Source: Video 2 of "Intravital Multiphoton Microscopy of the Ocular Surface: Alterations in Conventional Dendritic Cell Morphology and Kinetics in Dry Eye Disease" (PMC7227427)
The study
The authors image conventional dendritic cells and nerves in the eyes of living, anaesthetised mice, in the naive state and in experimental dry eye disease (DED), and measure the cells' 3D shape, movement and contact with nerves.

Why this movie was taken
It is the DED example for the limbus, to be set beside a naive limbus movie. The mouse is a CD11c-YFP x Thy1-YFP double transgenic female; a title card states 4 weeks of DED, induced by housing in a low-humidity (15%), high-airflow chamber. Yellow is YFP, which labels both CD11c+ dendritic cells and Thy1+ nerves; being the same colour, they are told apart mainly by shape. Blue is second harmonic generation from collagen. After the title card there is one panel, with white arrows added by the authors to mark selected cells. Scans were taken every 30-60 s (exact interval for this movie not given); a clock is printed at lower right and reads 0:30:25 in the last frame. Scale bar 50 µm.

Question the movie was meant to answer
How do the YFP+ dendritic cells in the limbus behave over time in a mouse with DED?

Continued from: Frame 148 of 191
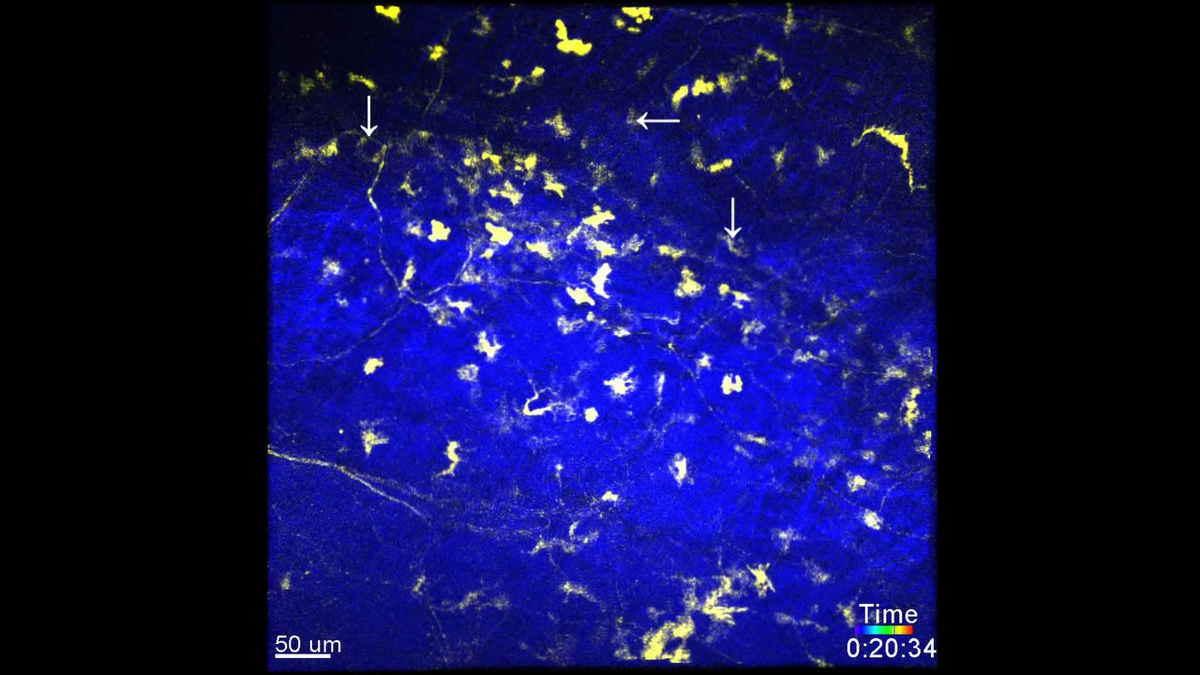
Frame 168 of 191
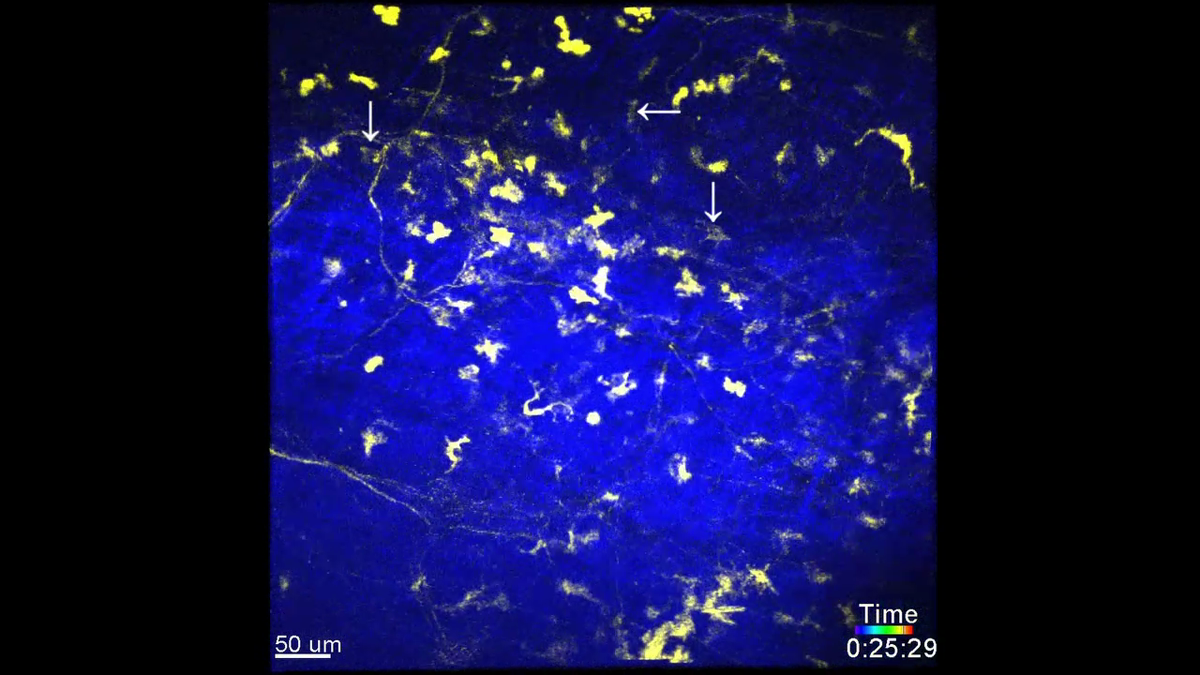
The right-hand arrowed dendritic cell now makes its most sustained move so far, shifting roughly 17 µm over 4.9 min, away from the bright neighbour below it. It advances fairly steadily at 3-4 µm/min as its upright form spreads into a star-like body, so crawling and reshaping go together. The faint arrowed cell, nearly halted since about 8 min, sends out an arm by 21:58 and its centre follows perhaps 6 µm, suggesting a pause rather than anchoring, though its signal is weak. The cell near the curved nerve's end moves slightly away from the fibre and back, without net progress.

The cell beside the nerve bundle reorganises along its axis: its long trailing process shortens by about 8 µm and fades while the arm at its opposite end lengthens, probably a change of polarity without travel. In the collagen-rich area, the two-lobed cell's cleft fills in by 24:05, leaving one oblique body, so the cleft was probably a reversible contraction. The hook-shaped cell now shows a long, curved side process while its body stays put.

Nerve fibres near the curved nerve sharpen while cells and collagen at the opposite corner fade, so a depth or tilt change fits better than growth or cell loss.

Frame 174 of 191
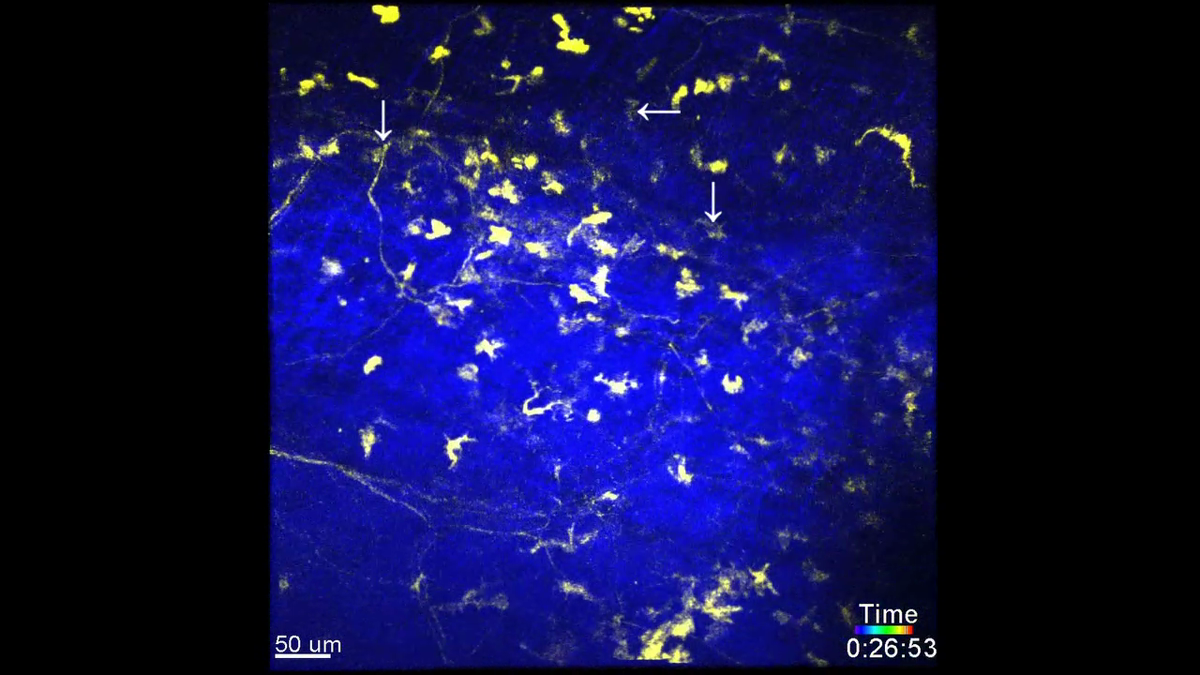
The cell near the curved nerve becomes hard to follow: its faint body beside the fibre fades over these 84 s, although the neighbouring small bright cell and the nerve stay clear. It may have moved onto the fibre's upper end, where the arrow now points, or left the imaged depth; the end of the nerve is no brighter than it has been before, so its arrival there is not shown. The right-hand arrowed cell slows after its recent run, shifting about 4 µm as its star-like arms flatten. The faint arrowed cell makes no clear progress.

The cell beside the nerve bundle continues to draw in its trailing process and lengthen the arm at its opposite end. Other anchored neighbours also remodel. A cell in the crowded cluster shows a long curved process from 26:11, a blocky cell in the collagen-rich area folds into a cup around the same centre, and a nearby star-shaped cell spreads sideways. The hook-shaped cell's side process loses its curved tip. Such local actin-driven probing without travel continues.

Cells toward one corner fade together with the collagen while a central fibre sharpens, so changing depth or tilt is likelier than cell loss or nerve growth.

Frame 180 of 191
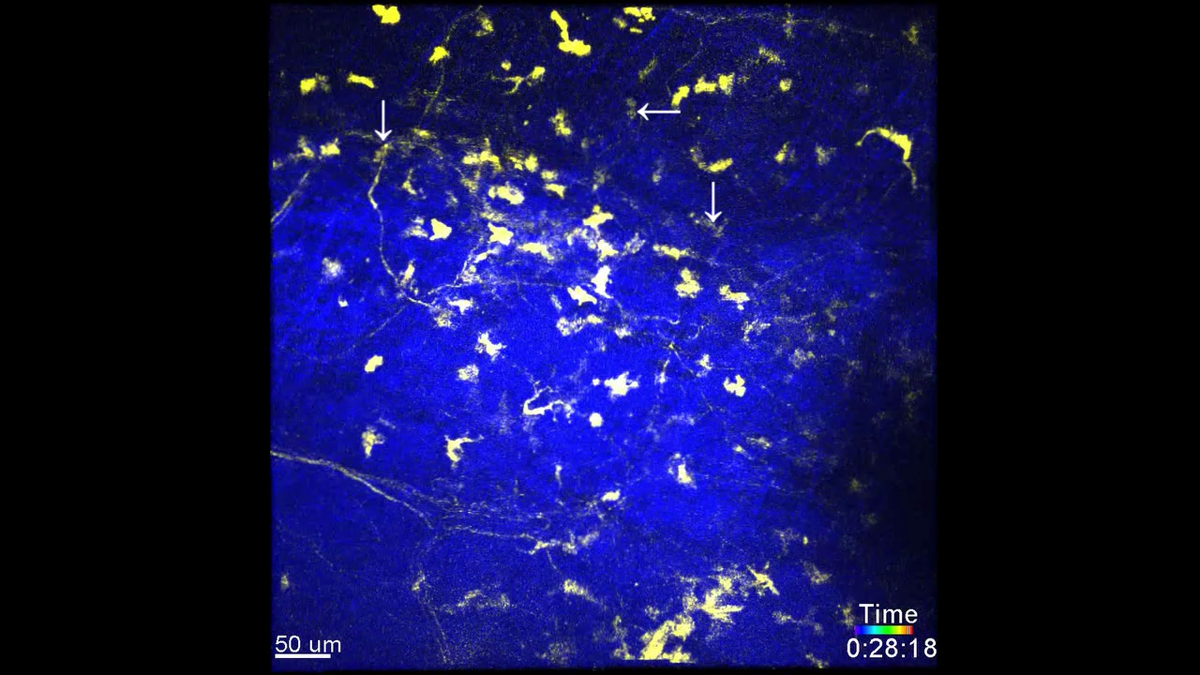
The right-hand arrowed limbal dendritic cell keeps creeping over these 85 s, shifting roughly 5 µm as it flattens into a broad, faint shape, so it has slowed rather than stopped. The faint arrowed cell stays put. The cell near the curved nerve can no longer be picked out from the fibre: the patch it occupied has faded to background, and overlap with the nerve's end and loss from the imaged depth cannot be told apart.

Anchored neighbours are livelier. The cell beside the nerve bundle has now lost almost all of its trailing process and carries a longer arm at the opposite end. A small bright cell at the edge of the crowded cluster has stretched into a spindle, lying obliquely alongside a nerve fibre. The long curved process in the cluster is withdrawn by 28:18, so that extension was reversible and probably exploratory. In the collagen-rich area, the cup-shaped cell opens into several blunt lobes around the same centre. The bright cell above the right-hand arrowed cell draws out into a shallow crescent. Actin-driven protrusion and actomyosin contraction would account for such changes without net movement.

Cells along one border nearly vanish together with the collagen, so a further tilt or depth change is likelier than cell departure.

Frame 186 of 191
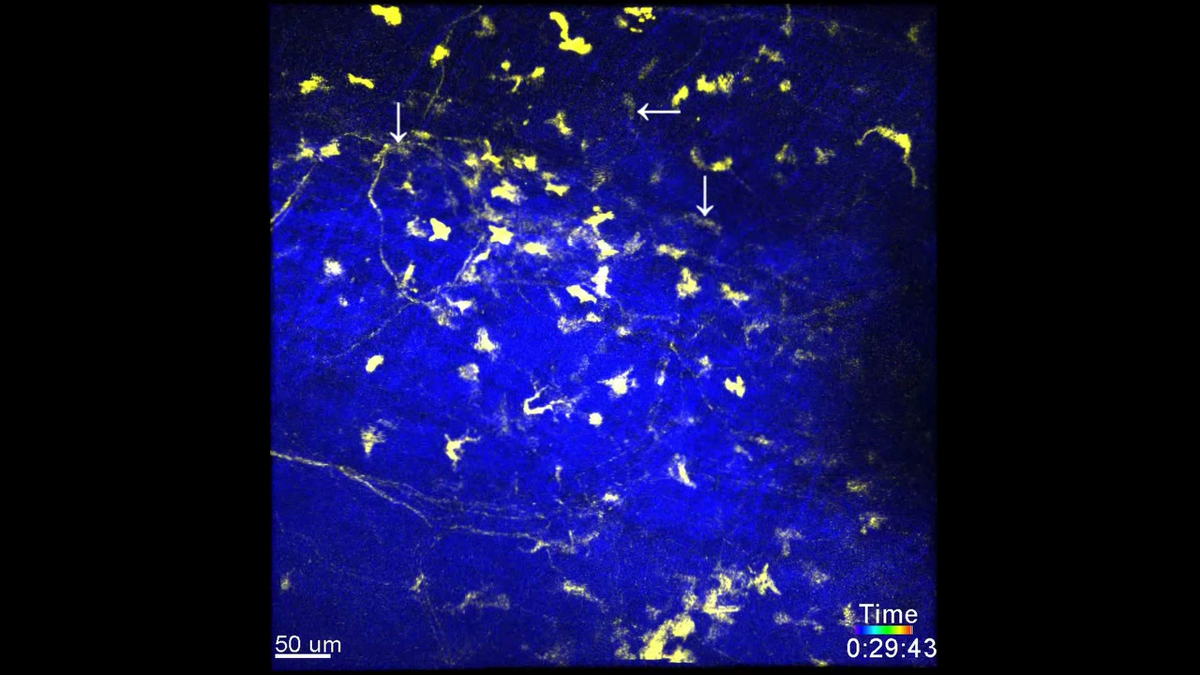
New faint signal appears beside the curved nerve: it gathers between 29:00 and 29:43, about 13 µm to one side of the fibre's upper end, while the nerve keeps its course. The arrow follows it, so it may be the arrowed dendritic cell moving in another burst. A dim patch was already present there, however, and the cell could not be followed in between, so another body coming into view is also possible. The right-hand arrowed cell stays broad and flat and moves on by perhaps 5-8 µm, mostly after 29:00, continuing its slow crawl. The faint arrowed cell also shifts about 6 µm by 29:43, in the direction of the arm it sent out earlier, so its stall was again a pause.

Anchored neighbours keep probing: one star-shaped cell in the collagen-rich area gathers into a compact body with an upright process, the hook-shaped cell's thin upper branch weakens without the body leaving, and the spindle-shaped cell at the edge of the crowded cluster stays stretched beside its fibre.

Two cells that had nearly vanished near the border reappear in place while others close by fade, supporting changing depth or tilt rather than departure.

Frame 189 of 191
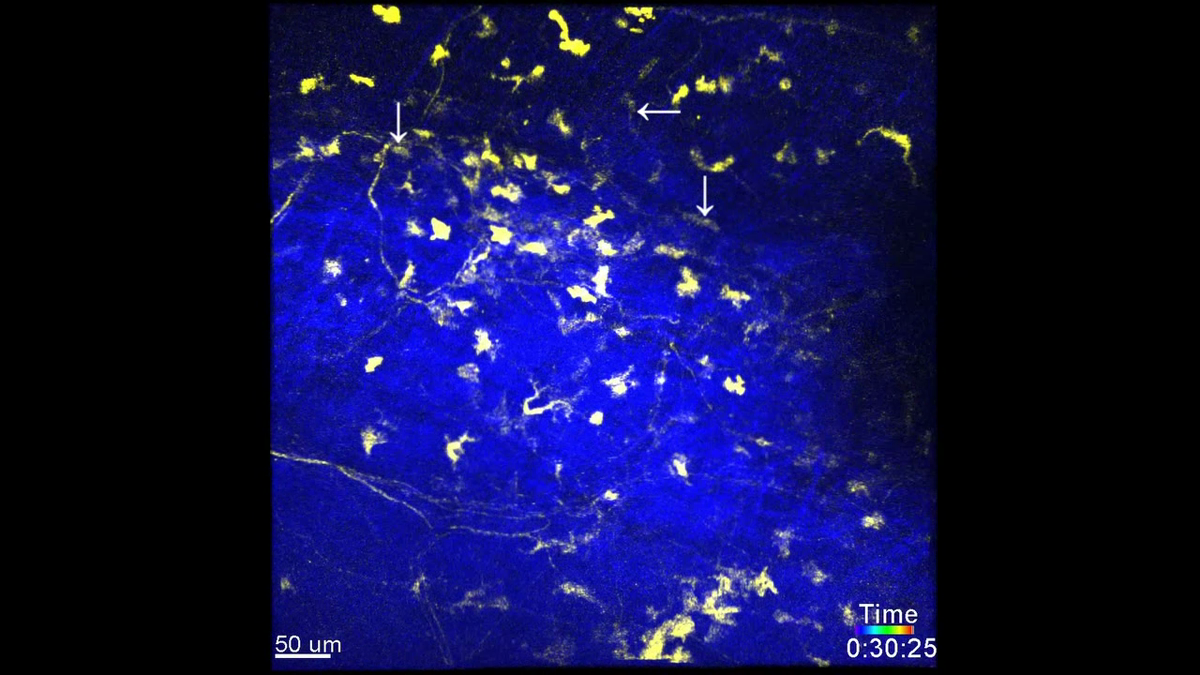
The limbal dendritic cells end the recording with little travel in these last 42 s: the right-hand arrowed cell edges on by perhaps 2 µm, the pace of its slow crawl, and the faint arrowed cell holds. The signal beside the curved nerve brightens in place.

Anchored neighbours still reshape. A branched cell in the collagen-rich area and a spiky one in the crowded cluster pull in their arms, and an elongated cell shortens around the same centre, probably through actomyosin contraction. The fine fibres that sharpen nearby follow existing paths, so depth or clearer detection explains them better than growth.

Over 30 min, most limbal dendritic cells in this DED mouse remain in place and probe locally, while a few crawl at about 3-4 µm/min with long stalls. Most of the crawlers are faint, but two bright cells near one border also moved off. The right-hand cell covered about 35 µm in the last 10 min alone. The dimness of the others could mean greater depth or lower YFP. Whether DED raised motility needs the naive movie, and stable nerve contact is not shown.

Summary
Dendritic cells in the limbus lie among sensory nerves above collagen, where they can sample antigen with their processes or crawl by actin-driven protrusion and actomyosin contraction. After 4 weeks of DED, most YFP+ cells here, probably dendritic cells, held their places for 30 min while extending, retracting and rounding. In the first 2 min this remodelling dominated; by 2:49 the first arrowed cells were stretching out or separating. By 8:26 several had crawled 15-20 µm while the nerves stayed fixed. One bright body left its partner and passed the image border by 11:15, and a second bright cell moved outward there by 14:03.

Net travel was small from about 14 to 20 min, but the right-hand arrowed cell extended an arm, shifted its bulk into it and withdrew its rear; from 20:34 it crawled about 35 µm in 10 min. An anchored cell beside the nerve bundle lost its long trailing process after 22 min while growing an arm at its other end. The nerves kept their courses; signal fading together with collagen fits changing depth, tilt or shading better than nerve or cell loss.

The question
Limbal dendritic cells in this DED mouse behave as a mixed population: most stay and probe with changing processes, while a few crawl at about 3-4 µm/min, separated by minutes-long stalls. Frames 73-97 and 97-121 show the early crawling, 127-139 the lull, and 148-189 the right-hand cell's renewed, sustained crawl. Frames 97, 133 and 189 show bright neighbours staying put.

The movie answers the question partly. Behaviour in this field is clear, but YFP does not prove cell identity, faint cells are hard to track, and depth is unresolved. In the companion naive limbus movie the arrowed cells shift only about 10-20 µm over a similar half hour, while bright anchored cells drift about as little in both (median net 3-4 µm). That agrees with longer tracks for some cells in DED, but one field from one mouse each, with arrows chosen by the authors, cannot establish it, and overlap with a nerve is not contact.

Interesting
1. Three of the four arrowed crawlers are faint, whereas most bright cells stay, although two bright cells near one border also moved. The faint cells could be a lower-CD11c subset or simply lie deeper. The pattern is suggestive, its cause uncertain. Depth-resolved tracking, then staining the same cells for subset and macrophage markers, would separate these.

2. The cell at the curved nerve crosses the fibre's upper end at about 10 min and stalls on the far side (frames 97, 103, 121). Its faint body fades after 24 min, and signal appears back on the first side at 29:43 (frames 174, 186). If this is the same cell, it reverses, which would suggest confined patrolling rather than directed exit. Confidence in the crossing is good, in the return low. 3D tracking with separately coloured nerves and chance-overlap controls would test it.

3. One bright, curved cell, roughly 110 µm long along its curve, keeps its position and general form until its far process fades in the last minutes. It might lie along a vessel, although no vessel is labelled, or be several joined cells. Its persistence is clear; the explanation is a guess. Labelling CD31 and LYVE-1, with membrane and nuclear markers, would test both.

